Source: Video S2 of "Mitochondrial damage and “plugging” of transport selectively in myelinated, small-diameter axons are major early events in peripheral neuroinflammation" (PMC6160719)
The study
The authors use confocal microscopy in living, anaesthetised mice to examine mitochondria and their transport in saphenous nerve axons of different calibres, in experimental autoimmune neuritis (EAN, a model of Guillain-Barré syndrome induced by immunisation with peripheral nerve antigens), in controls, and after focal laser damage.

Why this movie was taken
It shows the exposed nerve on the first day of EAN signs, 40 min after a first recording (Video S1) of the same axons. Red is TMRM, which accumulates in mitochondria that keep their membrane potential, in axons and in other cells. Green is isolectin B4, which labels the surface of inflammatory cells and, faintly, myelin. Single panel; nerve fibres run roughly left to right. Green arrows mark inflammatory cells, the circle marks one such cell beside an axon, and the white arrow points to an axon; the marks are overlays. The printed clock runs from 0 to 186 s (50 frames, about 3.8 s apart if evenly spaced). Scale bar 20 µm.

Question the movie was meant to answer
During early EAN, what do the inflammatory cells do over about 3 min, and how are mitochondria arranged and labelled in the axons near them?

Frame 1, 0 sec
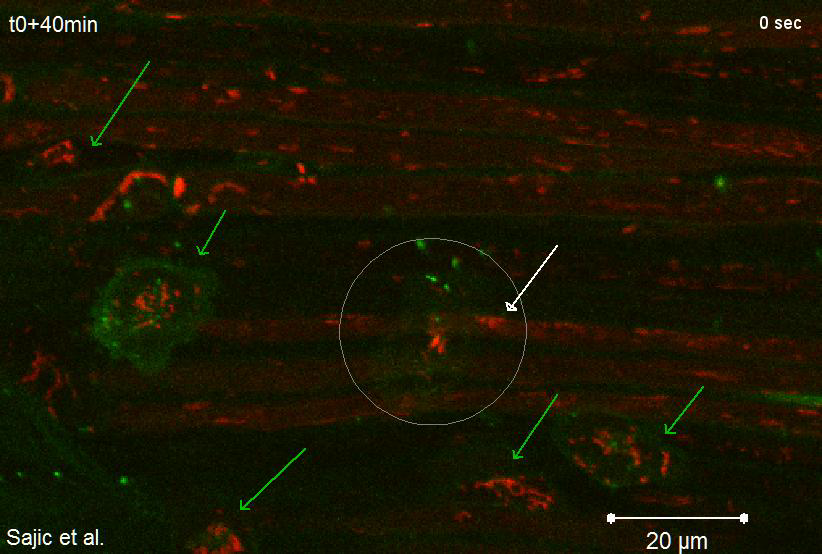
This is a living peripheral nerve in which axons share the endoneurium with Schwann cells and, on this first day of EAN signs, infiltrating immune cells. Axons rely on mitochondria that respire in place or ride microtubules, driven by kinesin away from the cell body and dynein back toward it. TMRM enters mitochondria according to their membrane potential, so it reports which ones are still polarised. The recording tests whether inflammatory cells move or change shape within minutes, and whether nearby axonal mitochondria keep their charge and transport.

Inflammation is already established. One rounded, lobed cell, nearly 20 µm across and probably a macrophage, carries isolectin B4 around its margin and in small puncta, perhaps endocytic vesicles, while its polarised mitochondria cluster centrally. An oval cell near the scale bar has mitochondria spread more widely, and other marked cells show TMRM with little lectin. The circled cell is faint, with lectin puncta and a mitochondrial cluster against the axon.

Many axons hold short mitochondria aligned with their length, so potential is not lost throughout the nerve. Some, including the arrowed axon, also have diffuse TMRM in the axoplasm, which could mean dye lost from depolarising mitochondria, or simply cytosolic or out-of-focus dye. One frame cannot show transport.

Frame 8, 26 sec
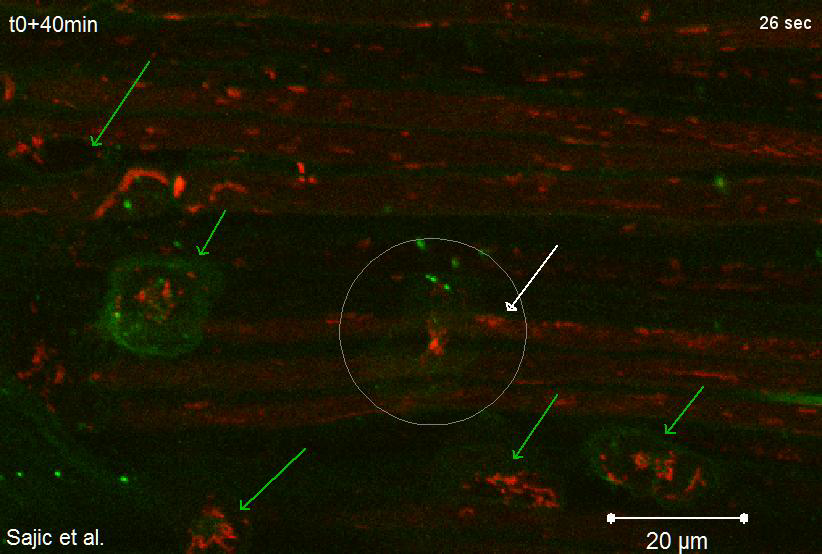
Some inflammatory cells are crawling while the nerve around them stays still, so this is active migration and not tissue drift. The oval cell near the scale bar advances about 4-5 µm along the fibres in 26 s, roughly 10 µm/min, with its lectin-labelled outline and reshuffling mitochondria travelling together. That speed suggests amoeboid crawling, in which leukocytes push out actin at the front and contract actomyosin behind. The marked cell above the large macrophage-like cell moves its mitochondrial cluster a similar distance the opposite way, so the two share no common direction.

The macrophage-like cell changes shape more than it travels: its lower lobe withdraws and its margin on the side away from the circle pulls in about 2 µm, probably by cortical contraction, while its mitochondria stay central. The circled cell keeps its cluster against the axon.

Most axonal mitochondria hold position and TMRM, and the arrowed axon's diffuse signal persists. Most are therefore docked at this timescale, but small movers could be missed.

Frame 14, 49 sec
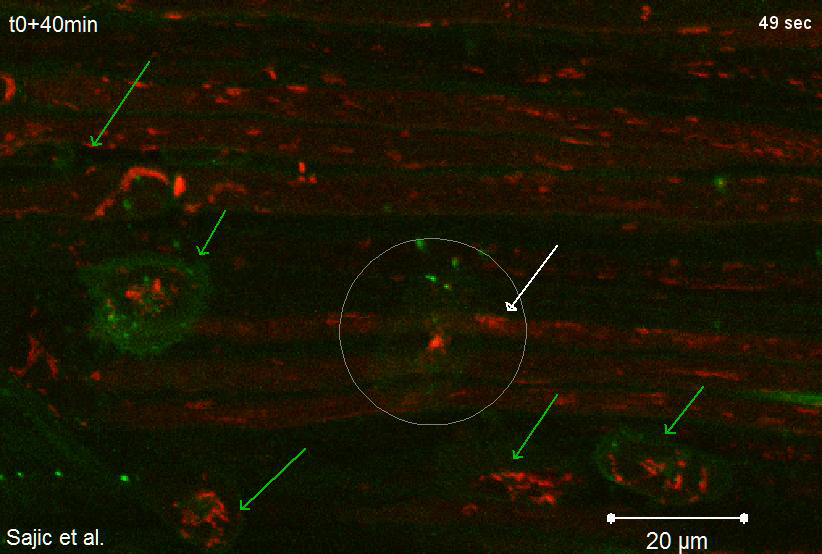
The macrophage-like cell now reverses its earlier retraction and polarises. Its margin farthest from the circled cell spreads about 4 µm into a thin, lectin-labelled sheet, the opposite margin withdraws 1-2 µm, and its mitochondria shift 1-2 µm the same way. The earlier pull-in was therefore one phase of a protrusion-retraction cycle. Actin polymerisation probably pushes the new front, and whether real travel follows is still open.

The marked cell above it migrates fastest. It slides between fibres at about 15 µm/min, mitochondria ahead of a dark oval (probably the nucleus) and lectin puncta trailing, until its mitochondria have left the imaged area. The oval cell near the scale bar has slowed, its front gaining about 2 µm, while the marked cell at the nerve's lower edge pushes its mitochondria about 3 µm inward. Crawling is thus intermittent and differs between neighbours.

The circled cell stays, its mitochondrial cluster becoming more compact beside the axon. Axonal mitochondria again mostly hold position and TMRM, so 23 s of nearby crawling brings no visible depolarisation.

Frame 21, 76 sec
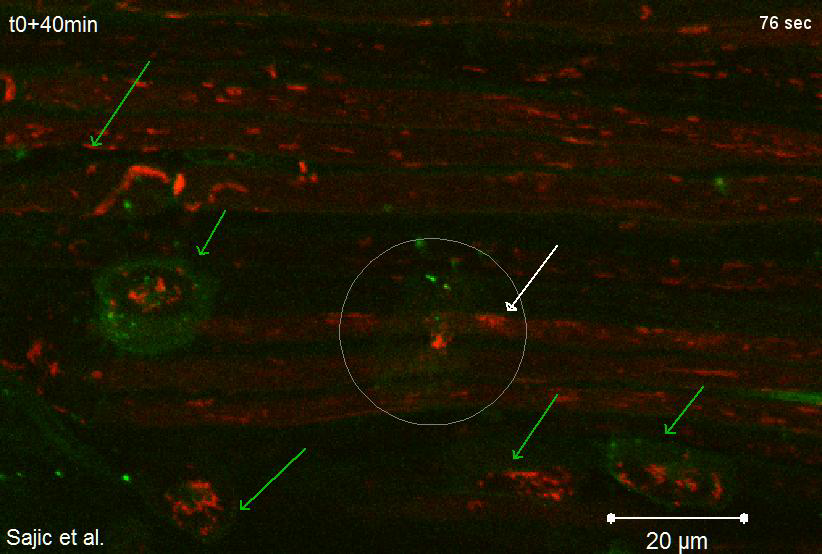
The macrophage-like cell is probing rather than travelling. Its thin sheet persists for most of the interval, then withdraws about 2 µm late on, while the margin facing the circled cell regains about 1 µm and the mitochondria stay roughly in place. A front that fails to adhere probably collapses under cortical contraction, so the earlier polarisation did not become migration.

The fast cell above it keeps going between the fibres: its trailing lectin puncta advance about 6 µm, near 14 µm/min. An elongated lectin-outlined profile farther back in the same gap, already there at 49 s, draws its nearer end 3-4 µm away, so it is not following. The oval cell near the scale bar creeps on, its rear drawing up about 2 µm and its front gaining about 1 µm. The marked cell at the nerve's lower edge moves its mitochondria about 2 µm further.

Axonal transport continues in the upper fibres: one short mitochondrion runs about 8 µm in 23 s, near 0.35 µm/s, as microtubule motors could drive. The circled cell stays anchored, and most mitochondria around it, including those at the arrowed axon, keep position and TMRM.

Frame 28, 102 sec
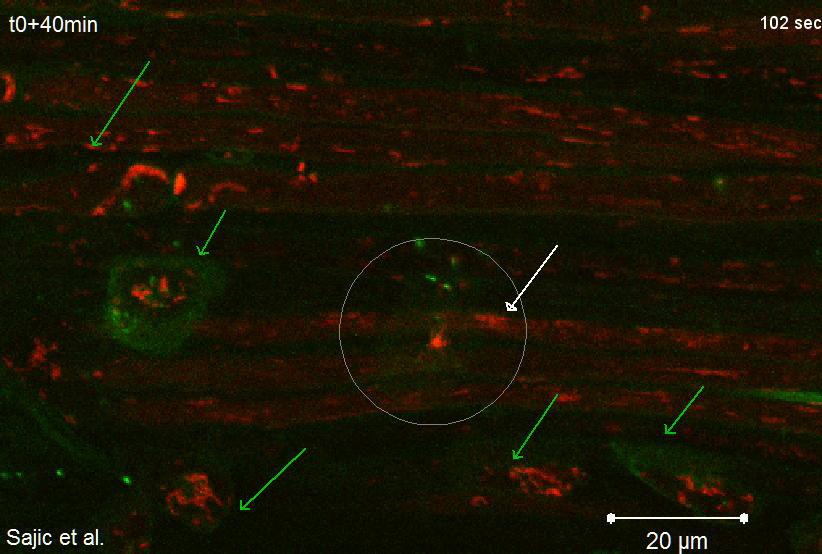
The oval cell near the scale bar changes from a creeping oval into a polarised, elongated crawler. The front edge of its mitochondrial group advances about 4-5 µm, near 10 µm/min, while the rear edge moves up about 8-9 µm and leaves a tapering, lectin-labelled tail almost free of TMRM. The tip of the tail barely moves, so the cell is stretching. It is probably still attached at the back, with cytoplasmic flow or motors carrying organelles forward.

More cells arrive at the nerve's lower edge: a faint lectin outline beside the marked cell there now holds several polarised mitochondria, and another lectin-labelled cell appears ahead of the oval cell's front.

The macrophage-like cell swings its asymmetry round: the margin away from the circled cell withdraws another 2 µm and the facing margin extends about 1 µm, with mitochondria near the centre. This is still mainly reshaping. The fast cell's trailing puncta are gone from view.

The circled cell stays anchored, and nearby axonal mitochondria keep their positions and TMRM. In an upper fibre one short mitochondrion travels about 11 µm between 72 and 98 s, near 0.4 µm/s, so transport is not arrested there.

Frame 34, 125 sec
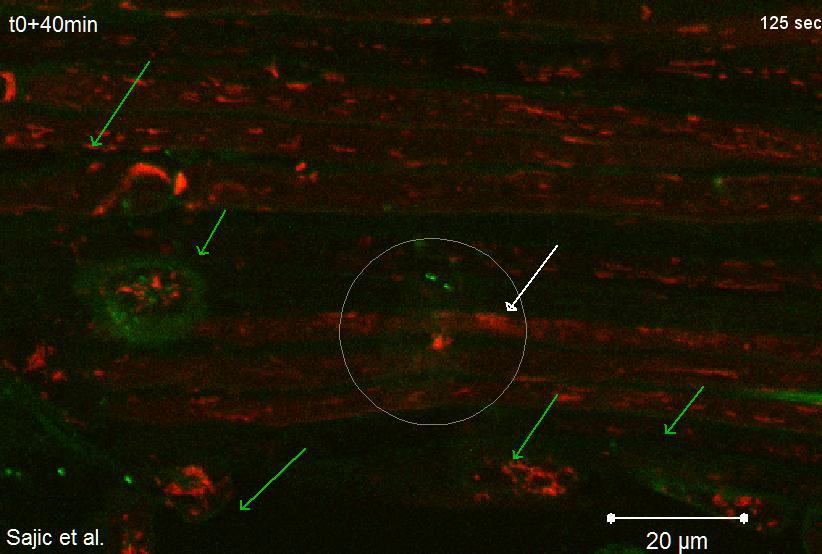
The oval cell near the scale bar starts to bring its rear forward, the step the stretched cell still had to make. The back edge of its mitochondrial group advances about 5 µm and the front edge about 3 µm, bringing the cell to within about 2 µm of the lectin-labelled cell ahead. The broad trailing sheet narrows toward the body and its rear margin moves up about 4 µm, leaving a lectin punctum where the tip had been. Actomyosin contraction probably pulled the rear in, though part of the sheet may have left the focal plane.

The macrophage-like cell again extends its margin away from the circled cell, by about 5 µm, mostly in the second half of the interval. The opposite margin withdraws 2-3 µm. This repeats the extension seen by 49 s, so it favours recurrent probing on one side, not yet sustained travel.

Beside the marked cell at the nerve's lower edge, the newcomer brings more polarised mitochondria into view. The outermost fibre beside the oval cell and its neighbour fades in TMRM and lectin background together, so it is probably leaving focus, not depolarising.

The circled cell stays anchored, and axonal mitochondria nearby mostly keep position and TMRM.

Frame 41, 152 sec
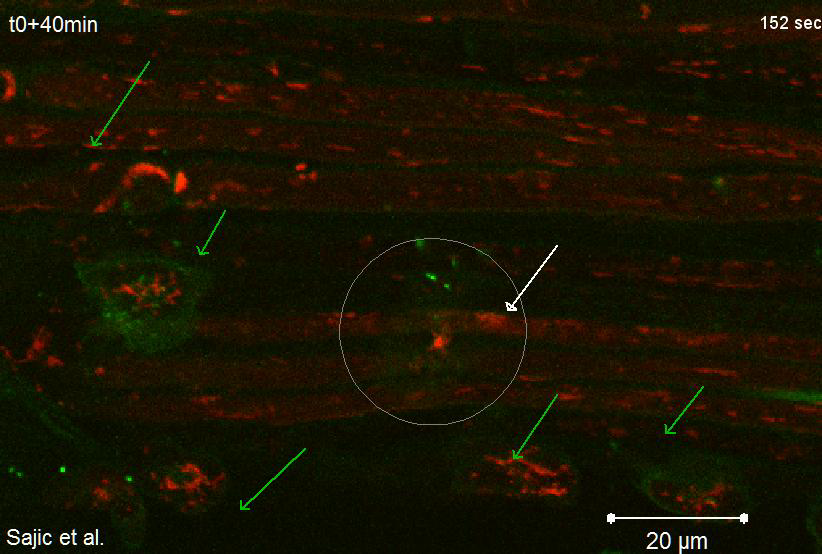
The oval cell near the scale bar reverses after nearing the cell ahead. Its mitochondria spread toward the rear while their front edge withdraws: the group shifts back about 5 µm and its front by about 7 µm, while the lectin outline rounds up around them and its front pulls in about 5 µm. The rear margin stays where it had been drawn up, so contents flowed back inside a shortening cell. The timing would fit contact repulsion, known from fly macrophages (PMC4398973), but contact is not shown. Its neighbour holds its place along the fibres.

The newcomer at the nerve's lower edge moves its mitochondria about 6-7 µm inward, then turns to run along the edge, its lectin-labelled rear still pointing back the way it came. This is clear crawling.

The macrophage-like cell keeps most of its extended margin without advancing; its lower flank indents while its lower lobe pushes out about 1 µm, again favouring reshaping over travel.

The circled cell stays anchored, and most nearby axonal mitochondria keep position and TMRM; the arrowed axon's diffuse signal persists. In an upper fibre a short mitochondrion covers about 5 µm in 11 s.

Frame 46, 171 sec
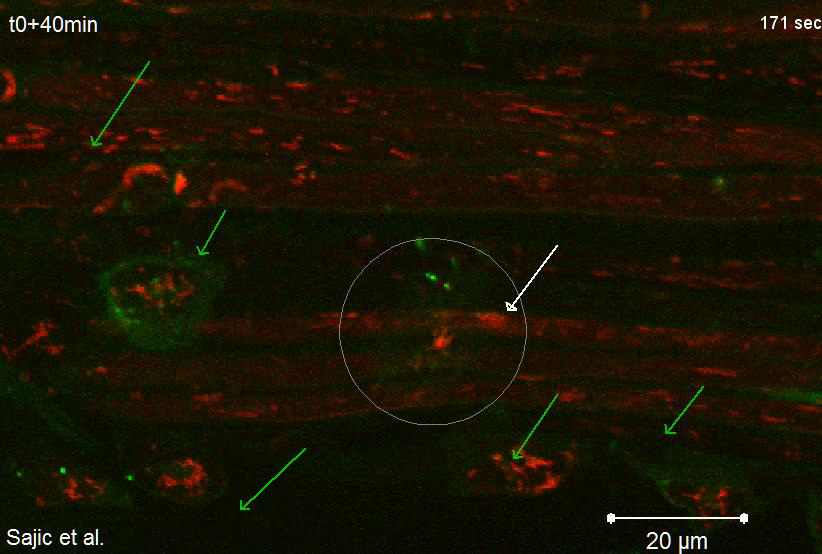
The infiltrating cells keep changing course independently. The macrophage-like cell draws in its margin away from the circled cell by about 3-4 µm over some 15 s, while the facing margin spreads about 2 µm and its mitochondria follow by only 1-2 µm. Lectin sharpens along the retracting side, probably because contraction gathers membrane there. This second failed extension strengthens the case for recurrent probing.

The oval cell's reversal was brief: its mitochondria move forward 1-2 µm, again leaving a lectin-labelled tail free of TMRM. The newcomer at the nerve's lower edge completes its turn. Its mitochondria advance another 3-4 µm along the edge and its lectin-labelled rear, which had pointed outward, swings in by about 7 µm, so the whole cell has rounded the corner, as a leukocyte would when its rear contracts after the front. Nearby lectin puncta stay put, suggesting they are not carried inside it.

The circled cell remains anchored, and axonal mitochondria beside it keep position and TMRM. Many mitochondria in an upper fibre appear brighter for a single frame, more likely a brief tissue or focus jolt than repolarisation.

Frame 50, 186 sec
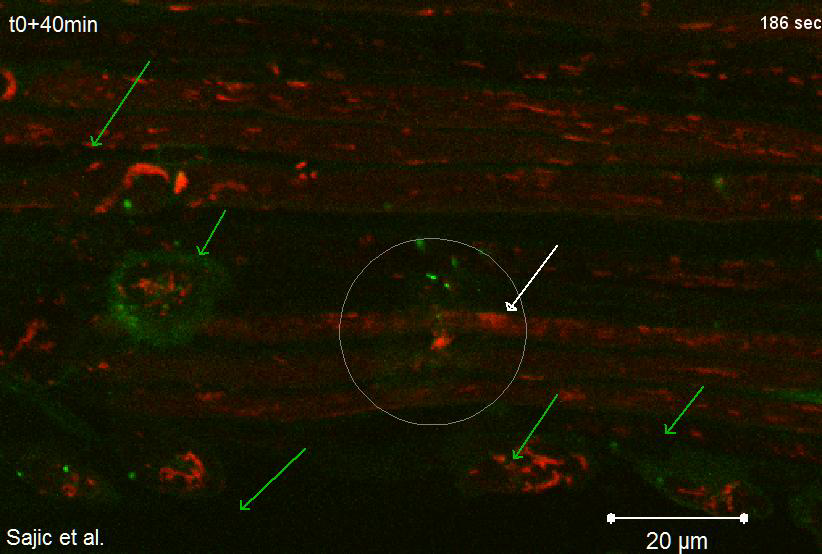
The infiltrating cells end the recording still motile but out of step. The macrophage-like cell rounds up: its margin away from the circled cell draws in about another 1 µm, mostly early, then holds, while its lower flank facing that cell fills out. Its mitochondria remain central, so cortical contraction has probably only redistributed cytoplasm. The oval cell near the scale bar resumes forward movement, its lectin-outlined front gaining 2-3 µm while its mitochondria follow by only 1-2 µm, so here the protruding front leads the organelles. Its neighbour's mitochondria stretch 1-2 µm the same way. The newcomer at the nerve's lower edge gains no ground, and its TMRM dims, perhaps as it leaves focus.

The upper fibre's mitochondria dim again without an obvious rise in axoplasmic TMRM, supporting a brief focus shift over changing potential.

The circled cell stays anchored, and nearby axonal mitochondria remain mostly stationary and polarised. Three minutes therefore show active immune searching without visible new axonal depolarisation; the arrowed axon's diffuse TMRM was present from the start, and its cause remains unresolved.

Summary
In this inflamed nerve, crawling immune cells share the endoneurium with axons whose mitochondria mostly stay in place, so immune movement is fast while axonal mitochondrial arrangement is stable over minutes. One marked cell slid between fibres at about 15 µm/min and left the imaged area. The oval cell near the scale bar stretched by 102 s, came within about 2 µm of another cell by 125 s, reversed by 152 s and resumed by 186 s; its mitochondria still ended about 15 µm ahead. The marked cell at the nerve's lower edge moved its mitochondria about 11 µm, and a newcomer beside it entered, turned and followed the edge. The macrophage-like cell extended by 49 s and again by 125 s, withdrew each time and made no clear net headway once slow tissue drift (about 1.5 µm) is allowed for. Actin protrusion and actomyosin contraction probably drive these behaviours. The circled cell stayed beside its axon, whose diffuse TMRM persisted.

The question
Partly answered. Inflammatory cells crawl, stretch, reverse, turn, probe or stay anchored. Axonal mitochondria are mostly short, aligned and stationary, but a few in the upper fibres travel at 0.3-0.5 µm/s, near the 0.30 µm/s average in naive saphenous nerve (PMC3876979). Discrete polarised mitochondria are plentiful in the upper fibres; near the circled and macrophage-like cells there are fewer, with more diffuse axoplasmic TMRM, unchanged from 0 to 186 s. Forty minutes earlier (Video S1) the arrowed axon was packed with discrete bright mitochondria, and the circle held only a lectin haze. The loss of discrete signal therefore happened between the recordings, which fits partial depolarisation; focus also differs, and the movies do not show that the cells caused it. In the EAE spinal cord, depolarised axonal mitochondria do cluster with infiltrates (PMC5021937). No unimmunised control is included.

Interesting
1. The oval cell's mitochondria gather forward, leaving a lectin-labelled tail almost without TMRM (102 s), and flow back on reversal (152 s). They may supply ATP near the front or be carried passively. The redistribution is clear; its function is a guess. Test with a potential-independent mitochondrial label, an ATP sensor and Miro1 loss in leukocytes.

2. The oval cell reverses just after nearing another cell. This could be contact repulsion or coincidence; one event, low confidence. Test by scoring many encounters in 3D, with a membrane label to show contact, against reversals of isolated cells.

3. The arrowed axon changed from discrete to diffuse TMRM within 40 min, and a mitochondrial cluster, probably the circled cell's, is now beside it. I am fairly confident of the change, not of its cause. Test with continuous 3D imaging, a potential-independent axonal mitochondrial label, and nitric oxide or superoxide blockade.

